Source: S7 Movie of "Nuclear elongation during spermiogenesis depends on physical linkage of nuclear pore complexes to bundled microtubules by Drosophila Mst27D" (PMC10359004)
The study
The authors examine what Mst27D, a testis-specific protein with sequence similarity to the microtubule-binding protein EB1, does in Drosophila melanogaster spermiogenesis. From earlier work, the round spermatid nucleus is known to become a thin needle, with a microtubule-containing structure, the dense complex, beside it. They film spermatid cysts released from dissected testes into culture medium.

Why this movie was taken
It is the mutant counterpart of films of cysts with Mst27D function. The text gives the genotype as Mst27D cc/Df(2L)ade3 (no functional Mst27D). Green is EGFP-α-tubulin (microtubules); magenta is histone H2Av-mRFP (chromatin, so nuclei). Single panel: maximum intensity projection of a region with some of a cyst's clustered nuclei, by spinning disc confocal at 25°C. Clock in h:min:sec, 0:00:00 to 10:35:39, about 3.3 min per frame (the methods state 90 s intervals for the related figure; unresolved). Scale bar 5 µm.

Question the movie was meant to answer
Without Mst27D, how are microtubules arranged near the spermatid nuclei, and what happens to nuclear shape and position over time?

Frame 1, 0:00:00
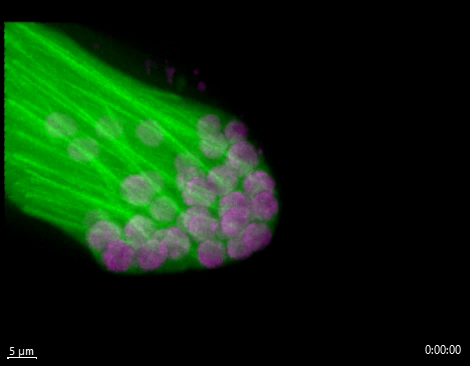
A *Drosophila* spermatid cyst normally holds 64 sister spermatids that differentiate together inside two somatic cyst cells. Their nuclei gather at one end of the cyst while the tails, each with an axoneme and mitochondrial derivatives lined by microtubules, grow away from them. In normal development microtubules gather at one side of each nucleus in the dense complex, which is already a thin cup on young spermatid nuclei and shifts to the side as they elongate (PMC7765066); the nucleus then narrows into a needle as its chromatin compacts and histones are replaced. Those microtubules are thought to help shape the nucleus. Because this cyst lacks functional Mst27D, an EB1-like protein, the film tests whether microtubules still assemble beside the nuclei, and whether the nuclei still elongate and hold their place.

The spermatids are at an early stage, with tails already elongating but nuclei not yet shaped. EGFP-α-tubulin shows long, roughly parallel bundles running down the tails, so this cyst can build extended microtubule arrays without Mst27D. The roughly 30 nuclei in view are round, about 5 µm across, and still filled with H2Av. Most crowd the cyst's head end, but several lie tens of micrometres behind it; one frame cannot say whether they are lagging or displaced, and scatter alone is not abnormal, since round nuclei in the companion film with Mst27D function also spread over some 50 µm. No one-sided tubulin cap is evident. In that companion film, made with the same markers, most round nuclei already carry a bright cup or V of tubulin, about three times the tail signal, so its absence here probably reflects missing or much weaker bundling.

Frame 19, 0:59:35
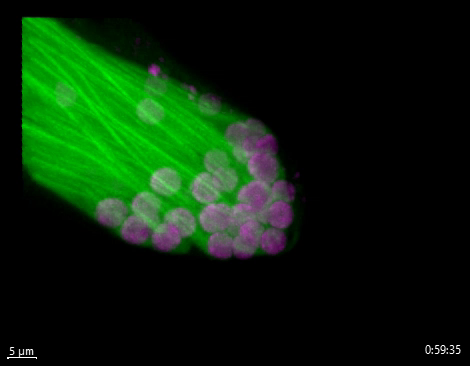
Over this first hour the spermatids stay at the round stage, but their trailing nuclei fall farther behind the head. The four far-trailing nuclei slide tailward among the tail bundles, ending roughly 5–12 µm farther from the leaders, and the two rearmost have left the view at its tailward limit by about 0:56. A fifth nucleus, nearer the head, keeps its distance to within about 1 µm, and the rear of the near-flank group ends about 4 µm farther back. The shift is therefore uneven, greatest for nuclei already deep among the tails, and favours displacement over laggards catching up. Sliding of the tail arrays could carry them, but nothing here reports the force.

Some nuclei also come into view on one flank and the tail bundles cross more obliquely, so the cyst is probably rolling a little as well, though rolling alone would not move nuclei along the bundles.

The nuclei are still spheres a little under 5 µm across and filled with H2Av, so neither flattening nor histone loss is visible. EGFP-α-tubulin still runs as long tail bundles, some passing over nuclei, with no one-sided cap. An hour is too short to call the lack of elongation a failure.

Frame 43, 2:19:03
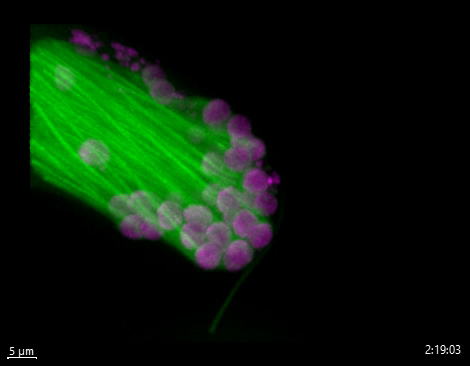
The tailward loss of nuclei continues. Two more round nuclei lying among the tail bundles slide tailward, almost parallel to the microtubules, one by about 10 µm and the other by about 13 µm relative to the leaders. The first had kept its place during the opening hour and now passes the near-flank group, which moves about 3 µm the other way, toward the head. The movement is gradual, about 0.1–0.2 µm/min. Rolling would carry nuclei across the bundles, so it cannot easily explain this. Probably these nuclei are weakly held and are carried along as the tail arrays elongate or slide, but the film does not show what moves them, and it cannot say that this needs the loss of Mst27D.

The nuclei remain round and H2Av-positive, though slightly smaller than at the start, and EGFP-α-tubulin forms no one-sided cap, so displacement here begins before any visible shaping. Most nuclei still line the head end, though in a looser, more spread row. A thin tubulin-containing strand now projects beyond that end, possibly a cyst-cell process; its origin is unclear.

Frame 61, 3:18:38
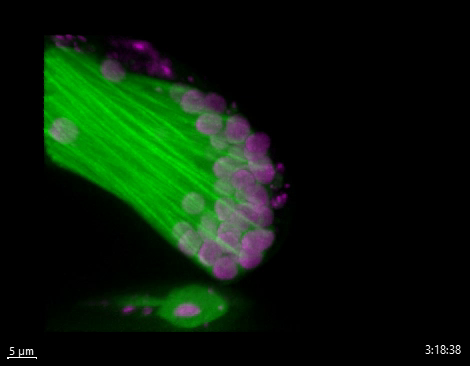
The spermatids are sorting into a tighter head cluster, while at least one nucleus is being left far behind. On the near flank, the trailing nuclei close by about 6–7 µm on the leaders, and two on the opposite flank also draw in, though rolling may hide some. The nucleus among the tail bundles slides about 7–8 µm farther tailward. Displacement is therefore not general: most nuclei can still gather without Mst27D. Probably some remain coupled to the head end while others have lost that link and move with the tail arrays.

A second nucleus enters the imaged region on the opposite flank around 2:32–2:35, already well behind the cluster, and then holds its distance. Because it arrives from outside the view, the film does not show whether it ever sat at the head.

Nuclei stay round and H2Av-positive, but they have become smaller: a nucleus that can be followed is about 10% narrower than in the first hour. EGFP-α-tubulin bundles now cross less, as if the cyst were untwisting, and still form no one-sided cap.

A separate tubulin-rich cell with its own oval nucleus appears beyond the head, where the thin strand ended. The strand may therefore be its process, though a cyst-cell extension contacting it remains possible.

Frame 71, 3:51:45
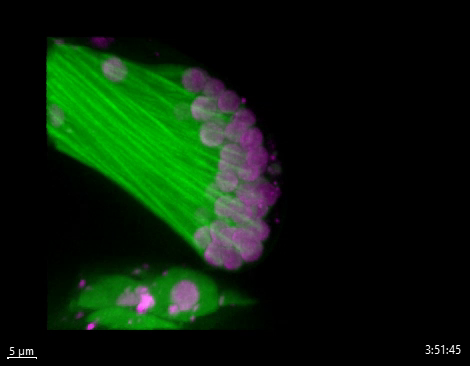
Most spermatid nuclei keep packing into the head cluster, while the detached ones stay behind. On the near flank, the trailing nucleus that lay deepest among the tail bundles moves gradually forward about 3–5 µm to the rear of the cluster, and its two neighbours also draw in. One of them dims, so some of this could be rolling out of the imaged depth. The far-tail nucleus instead moves about 3 µm tailward, roughly along the microtubules, toward the edge of view. The isolated nucleus on the opposite flank barely moves. This supports the split between nuclei still coupled to the head and nuclei that have probably lost that link.

Without Mst27D, then, gathering still continues, but shaping has not begun: nuclei remain round and H2Av-positive, and EGFP-α-tubulin bundles cross some of them without forming a clear one-sided cap.

The neighbouring cell's size fluctuates abruptly, as changes in imaged depth would produce, so its larger outline need not mean growth.

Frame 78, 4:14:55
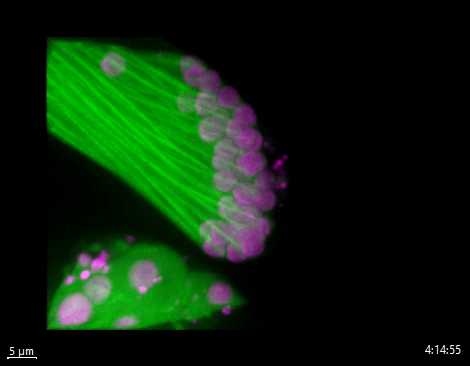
The spermatids keep the arrangement they had already sorted into: a packed head cluster, with a few nuclei left behind and none yet being shaped. The far-tail nucleus disappears from view at the tailward edge by about 4:05, consistent with its earlier slide, though a small shift of the whole cyst or a change in depth could contribute. The isolated nucleus on the opposite flank holds its distance from the head to within about 1–2 µm, so lying behind need not mean steady transport. On the near flank, the last dim trailing nuclei are lost from view and the rear nucleus packs against its neighbours, through gathering, rolling or both.

Head nuclei remain round and H2Av-positive. EGFP-α-tubulin bundles cross many of them, still without a clear one-sided cap.

The adjacent "cell" now shows several nuclei entering view progressively, so my single-cell description was wrong: it is a group of cells or a multinucleate tissue, probably somatic. The testis muscle sheath, which is multinucleate (PMC4725342), is one candidate, but no marker here identifies it. Its tubulin is diffuse rather than bundled, and its compact H2Av bodies may be chromatin debris from dying cells.

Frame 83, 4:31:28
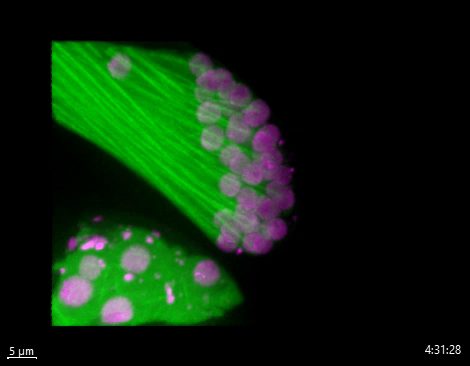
The spermatids loosen slightly at the head end but remain unshaped. The leading nuclei now sit about 1–2 µm farther from the rearmost ones, making a deeper, more open cluster. A modest spread like this could reflect uneven holding of nuclei without Mst27D, but a change in cyst tilt or curvature would look the same. The isolated nucleus on the opposite flank keeps its place among the tail bundles, so it has neither rejoined the cluster nor been carried farther back. Nuclei stay round and H2Av-positive. As they separate, more outlines are exposed, and EGFP-α-tubulin still crosses them as tail-aligned bundles without a consistent one-sided cap.

In the adjacent tissue, compact H2Av bodies change position by micrometres between neighbouring frames while its large nuclei move much less. Some lie within the tubulin-filled area, so engulfed debris in vesicles is plausible, though projection hides their true depth. Fine tubulin strands there also mean I was wrong to call its tubulin simply diffuse.

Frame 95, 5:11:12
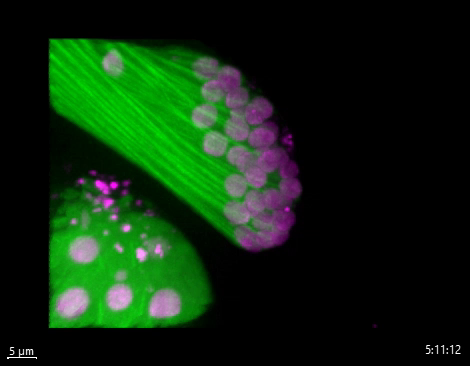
The spermatids still gather at the head without visible nuclear shaping. Nuclei on the flank nearest the isolated nucleus draw about 2 µm farther ahead of it, while its distance from the leading nuclei changes by no more than about 2 µm. It therefore stays behind without sliding steadily, so nothing seems to be pulling it tailward; whether it was ever linked to the head is unknown, because it entered view already behind.

Its outline does change, from round to slightly pointed around 4:58 and narrower by 5:11, and a few head nuclei look mildly oval or angular. Squeezing between bundles and neighbours could do this, and there is no shared direction of elongation. H2Av persists, and EGFP-α-tubulin still crosses nuclei as tail-aligned bundles, with no consistent one-sided cap.

The adjacent tissue's large nuclei now shift together as others enter view, so its new dome shape probably reflects bulk rolling or contraction rather than growth. Compact H2Av bodies collect at its ragged margin, consistent with local cell breakdown, though cell death itself is not seen.

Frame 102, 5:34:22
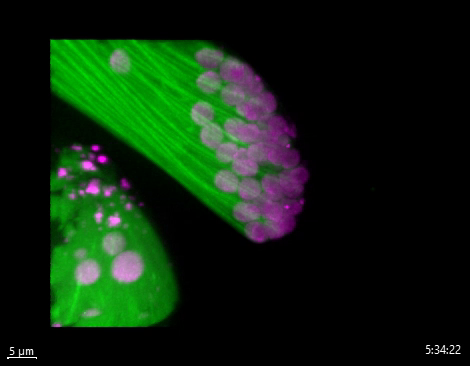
The spermatids remain at the round-nucleus stage, with the head cluster intact but unevenly stacked. On the flank facing the adjacent tissue, one rear nucleus gradually falls about 2–3 µm farther behind the leaders, while the isolated nucleus on the opposite flank keeps its distance from them to within about 1 µm. Local slippage of weakly held nuclei could explain this, but so could cyst rolling. The isolated nucleus stays slightly pear-shaped, about 1.2 times as long as wide, with its point changing side, so its outline is being deformed rather than steadily drawn out. Several head nuclei look oval, partly from overlap, but separable nuclei show no shared elongation along the tails. H2Av persists and EGFP-α-tubulin still forms tail-aligned bundles without consistent one-sided caps.

The adjacent tissue narrows and dark gaps open along one side as its large nuclei shift together, consistent with bulk contraction or rolling. A compact H2Av body repeatedly changes position around one large nucleus, which stays smooth and intact, so mobile debris fits better than fragmentation of that nucleus.

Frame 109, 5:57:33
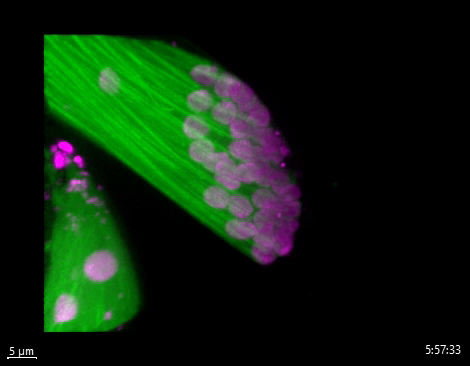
The spermatids hold their arrangement rather than advancing to nuclear shaping. The cyst shifts about 3 µm almost as a unit, mostly in the last few minutes, so the isolated nucleus keeps its distance from the leaders and from the nearest rear nuclei. It has now stayed behind without clear further transport, which fits a stable position better than continued pulling. Small gaps open and close among the head nuclei, consistent with loose packing or slight rolling. Nuclei remain round to mildly oval and H2Av-positive. The leading nuclei have little tubulin signal over them and stand out as dark gaps in the tubulin, so a bright cap should be easy to see there, yet none is present.

In the adjacent tissue, scattered H2Av bodies gather into a compact group at the receding apex by about 5:51. One large nucleus fades, another comes into view, and a third narrows and disappears, which suggests rolling with contraction. Probably the moving tissue sweeps or projects the debris together; the large nucleus still visible stays smooth and intact.

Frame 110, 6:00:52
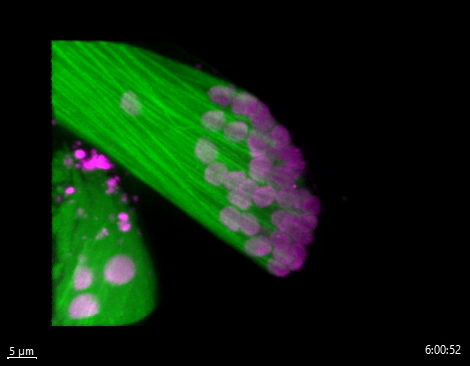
The cyst swings about 3–5 µm toward the adjacent tissue in a single 3.3-min step, far too fast for growth or tail elongation, so this is movement of the whole preparation. The isolated nucleus keeps its distance from the leaders on its flank. The nearest rear nuclei sit about 1 µm closer to it and farther from the leaders, but two other rear nuclei now overlap more, as a slight roll or tilt would produce. I would not yet read this as new slippage. Nuclei remain round to mildly oval and H2Av-positive, with tail-aligned EGFP-α-tubulin bundles but no one-sided caps, so shaping has not visibly begun.

In the adjacent tissue, another large nucleus comes into view and the H2Av bodies spread out, with the brightest group now beside the cyst flank. The gathering I described at 5:51 was therefore transient. That fits loose or vesicle-held debris carried by tissue movement, while the nuclei themselves stay smooth.

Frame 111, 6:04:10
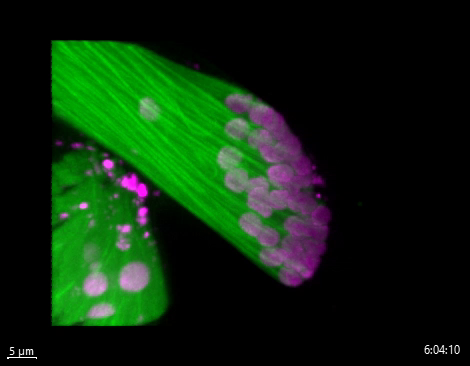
The cyst's rear head nuclei move back toward the leaders in a single 3.3-min step, so the previous frame's apparent slippage has reversed, which supports roll or tilt over nuclei losing their hold. The whole cyst moves tipward, but unevenly: the isolated nucleus by about 3 µm, the central rear nuclei by about 4 µm and the leading edge by only about 2 µm. Nuclei at different depths would shift this way if the head tipped. The neighbouring tissue travels about 2.5 µm in nearly the same direction, so drift or a shared push probably moves both.

Shaping has still not begun: spermatid nuclei stay round to mildly oval and H2Av-positive, with tail-aligned EGFP-α-tubulin bundles and no clear one-sided caps.

In the tissue, another nucleus comes faintly into view as a lower one narrows in profile, consistent with rolling. H2Av bodies string out along the margin facing the cyst. A few tiny ones also appear at the cyst tip; they could be adhering debris or chromatin from a damaged cell.

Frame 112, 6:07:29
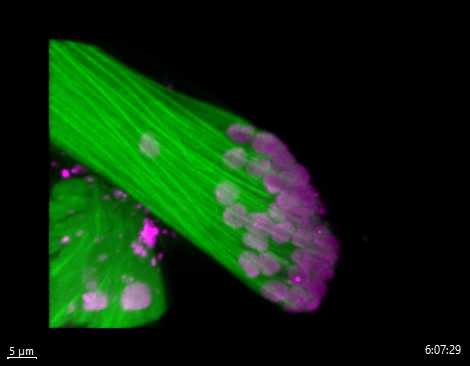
The cyst swings about 5–6 µm sideways toward the adjacent tissue in one 3.3-min step, carrying its nuclei along rather than sorting them further. The isolated nucleus keeps its distance from the leaders and nearest rear nuclei to within about 1 µm, so its place behind the head stays stable even through abrupt motion. Rear nuclei overlap differently, which probably reflects a slight roll. Nuclei remain round to mildly oval and H2Av-positive, and EGFP-α-tubulin still forms straight tail bundles without clear one-sided caps, so shaping has not visibly begun.

The tissue shifts only about 3 µm the same way, so the gap between them narrows; the cyst may be pressing on it, or both may be drifting unequally. The large H2Av clump between them travels farther than either, and a bright body now overlies the head nuclei. Such movement fits loose debris, so the small bodies near the tip are probably not chromatin released by these spermatids, whose nuclei look intact.

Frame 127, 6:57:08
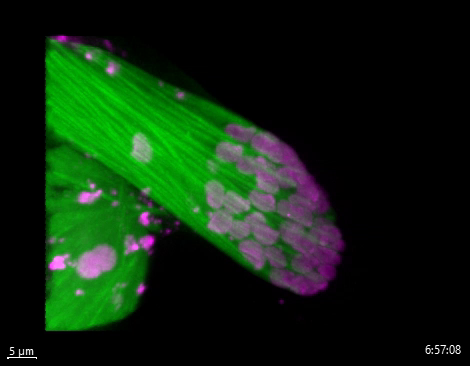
The spermatid nuclei are beginning to lose their round shape, the first hint across the head cluster that shaping may have started. By 6:50–6:57 many look oval or angular with flattened sides, and nuclei that can be separated are on average about 15% longer along the tail bundles than across them, where earlier they showed no preferred direction. The isolated nucleus lengthens too, from about 1.3 to 1.5 times as long as wide, pointed from about 6:24 and now angular. Early shaping driven by adjacent microtubules is possible, though compression could still contribute. EGFP-α-tubulin bundles cross nuclei without one-sided caps, and H2Av persists, so if this is shaping it starts without the dense-complex bundling seen on round nuclei with Mst27D function.

The cluster keeps its depth to within about 1 µm. The isolated nucleus keeps its distance from the nearest rear nuclei, so it remains behind but is not visibly transported.

In the adjacent tissue, two large nuclei approach gradually until their outlines overlap; this is probably rolling seen in projection, not fusion. H2Av clumps elongate and separate along its margin, and more bodies appear on the cyst's opposite flank, fitting loose or redistributed debris.

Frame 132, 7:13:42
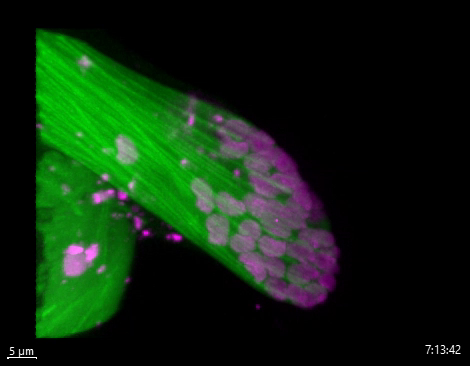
The spermatid nuclei keep the slight elongation seen at 6:57 without clearly adding to it. Separable head nuclei are still about 15% longer along the tail bundles than across, some near the rear are nearly round, and the isolated nucleus remains about 1.4–1.5 times as long as wide. The change has therefore neither reversed nor spread, which fits a slow, uneven start to shaping; pressure, rolling and overlap could still explain part of the mixture. H2Av persists, and tail-aligned EGFP-α-tubulin bundles cross nuclei without one-sided caps.

The leading nuclei end about 2 µm farther from the isolated nucleus, which keeps its spacing from the nearest rear nuclei to within about 0.5 µm. The head cluster is therefore deeper, through looser holding or tilt, without fresh tailward transport. From 7:07, hazy H2Av material overlies one flank; debris on the cyst or a cyst-cell nucleus are both possible.

In the adjacent tissue, the paired nuclear outline becomes single within one 3.3-min step, supporting overlap rather than fusion. Bright H2Av clumps shift on and off the remaining nucleus, then sit against it, as mobile or engulfed debris would.

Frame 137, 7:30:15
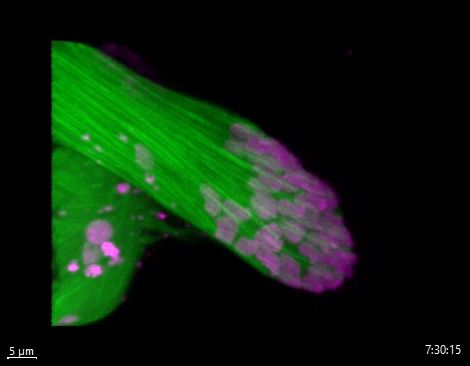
The head nuclei are now stretching along the tail microtubules. On the flank away from the adjacent tissue, many are narrow ovals parallel to the EGFP-α-tubulin bundles, which stripe across them. This shared direction strengthens the shaping onset hinted at 6:57, though tilt and overlap could exaggerate it. Rear nuclei on the other flank stay blunt or irregular. The isolated nucleus narrows and dims, but its long axis lies about 30–35° off the bundles, so pressure or roll may contribute there. H2Av persists, without clear one-sided caps.

The nearest rear nuclei end about 1.5–2 µm closer to the isolated nucleus, which keeps its distance from the leaders to within about 2 µm, consistent with local slippage or tilt.

The hazy H2Av material shifts many micrometres tailward between frames and then fades, favouring external debris over a cyst-cell nucleus. The adjacent tissue shows fine tubulin-containing strands reaching toward the cyst, perhaps processes or adhesions stretched between them.

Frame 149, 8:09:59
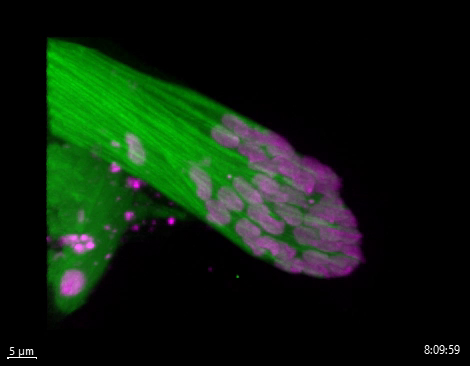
The head nuclei now look elongated across most of the cluster, which strengthens the possible shaping onset noted at 7:30. Rear nuclei on the flank facing the adjacent tissue, blunt before, become ovals lying mostly along the tail microtubules, from about 7:43 onward. The head also deepens by about 3 µm, so tilt or stretching of the cyst could still exaggerate their length. EGFP-α-tubulin stripes many nuclei without consistent one-sided caps, and H2Av persists, so there are still no needles.

The isolated nucleus is elongated but bent and oblique to the bundles, as is the nearest rear nucleus; without Mst27D, microtubules probably guide their shape poorly, though local pressure could do this too. The leaders end about 3 µm farther from the isolated nucleus while the rear nuclei end about 1 µm closer to it, so the cluster is spreading or tilting rather than moving as a block.

In the adjacent tissue, one large nucleus narrows and fades as another comes fully into view and the outline tapers, consistent with rolling and retraction.

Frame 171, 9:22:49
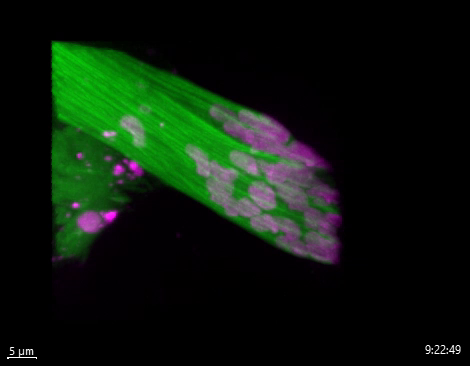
The spermatid nuclei complete a marked but uneven elongation in the first half of this interval and then change little. Nuclei that can be separated reach about 6 µm long, roughly twice their width, by 8:30–8:45, lying along the tail microtubules, most clearly on the flank away from the adjacent tissue. A few central nuclei stay blunt, and rear nuclei on the near flank pile into an irregular, overlapping group from about 8:59. EGFP-α-tubulin stripes cross them without one-sided caps, and H2Av persists. The nuclei can therefore double their length-to-width ratio without a visible dense-complex bundle; probably, without Mst27D, they couple poorly to these microtubules, although crowding and tilt also distort shape.

The isolated nucleus bends further into a hook but keeps about 12 µm from the nearest rear nuclei, so distortion continues without fresh transport. The head looks blunter and shorter because from about 9:00 its leading nuclei are cut off by the edge of the imaged region, so this is not compaction.

The adjacent tissue retracts about 9 µm, carrying its intact nucleus along. Its strands still reach toward the cyst at 8:46–8:59, then shorten to a frayed margin, consistent with stretched adhesions releasing.

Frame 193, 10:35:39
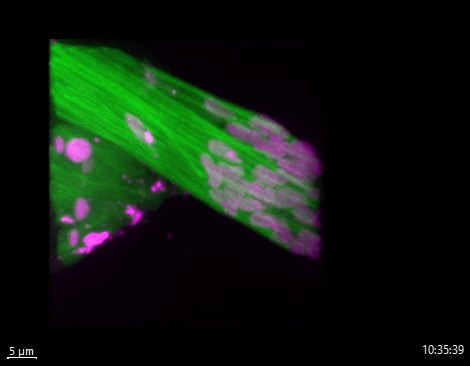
Spermatid nuclei remain elongated along the tail microtubules without Mst27D, but unevenly. Central nuclei that were blunt are now mostly ovals, many about 5–6 µm long and 2–2.5 µm wide, while the rear group stays crowded and irregular. The isolated nucleus gradually loses its hook and becomes a narrow spindle closer to the bundle direction, so its bend was reversible and elongation does not require a place in the head cluster. It remains well behind, without clear further transport. The edge of the imaged region removes several more micrometres of the head, so the leading nuclei can no longer be judged.

Microtubules may therefore still impose some shape although no dense-complex bundle forms: EGFP-α-tubulin stripes cross nuclei without one-sided caps. H2Av persists without dimming and no needles form, so the film ends before late shaping and cannot separate delay from block.

Bright H2Av bodies change position over and beside the isolated nucleus, favouring debris over condensing chromatin. The adjacent tissue extends back to the cyst, so the retraction I noted was not a lasting release.

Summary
Spermatids mature together in a cyst. Their nuclei gather at its head, their tails extend behind, and microtubules help shape each nucleus. In this cyst without functional Mst27D, EGFP-α-tubulin marks long tail bundles throughout but never a bright cap beside a nucleus. Nuclei start round, about 5 µm across, some far behind the head. From the first hour, nuclei among the tails slide tailward along the bundles at about 0.1–0.2 µm/min; at least five are displaced in turn and leave the view by 4:05, while most others pack into a head cluster. An isolated nucleus that enters view at about 2:35 already behind the cluster stays there. Abrupt swings at 6:01–6:07 are whole-cyst movement. Separable nuclei show no shared elongation until about 6:40, are about 1.15 times longer along the tails than across by 6:57, 1.4 times by 7:45 and about twice by 8:30, then change little. At 10:35:39 many are ovals about 5–6 by 2–2.5 µm, rear nuclei remain crowded and the isolated one is a spindle. H2Av persists and no needles form. From about 9:00 the head end is cut off by the edge of the imaged region.

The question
Partly answered. Microtubules form tail-aligned bundles that cross many nuclei, with no one-sided accumulation (4:14:55, 5:57:33, 10:35:39). In the companion film with Mst27D function and the same markers, most round nuclei carry a cup or V of tubulin; the brightest tubulin beside nuclei is 2.4–4 times the tail signal there and 1.1–1.3 times here. A maximum projection should not hide such a structure, so bundling in the dense complex is missing or strongly reduced; whether unbundled dense complex material remains is not shown. Nuclei stay round for over six hours, then elongate unevenly along the tails (compare 5:57:33, 8:09:59 and 10:35:39). Positioning is less clear: some nuclei slide tailward and one stays behind, but round nuclei with Mst27D function also spread over at least 50 µm, so scatter alone is not a defect. One mutant cyst, ending before needles, cannot separate delay from block or establish cause.

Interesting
1. Nuclei, including the isolated one outside the cluster, reach about twice their width in length without a visible dense-complex bundle, mostly between 6:40 and 8:40. Tail microtubules, crowding or forces within the nucleus could do this. The shape change is fairly certain, its cause is not. Local microtubule ablation with a nuclear-envelope marker could test it.

2. Nuclei shrink before elongating: their diameter falls by roughly 10–25% in the first three to four hours, by about 10% in one followed nucleus, with H2Av present. Volume loss may precede histone removal. Confidence is low to moderate because depth is unmeasured. Three-dimensional volumes with H2Av and protamine reporters would test it.

3. Nuclei deep among the tails are carried away one after another while most others gather, suggesting that hold on the head end differs from nucleus to nucleus. Confidence is moderate, since rolling hides some nuclei. Tracking each nucleus with its basal body and axoneme, in mutant and rescued cysts, would show whether stragglers have lost their tail connection and whether this depends on Mst27D.

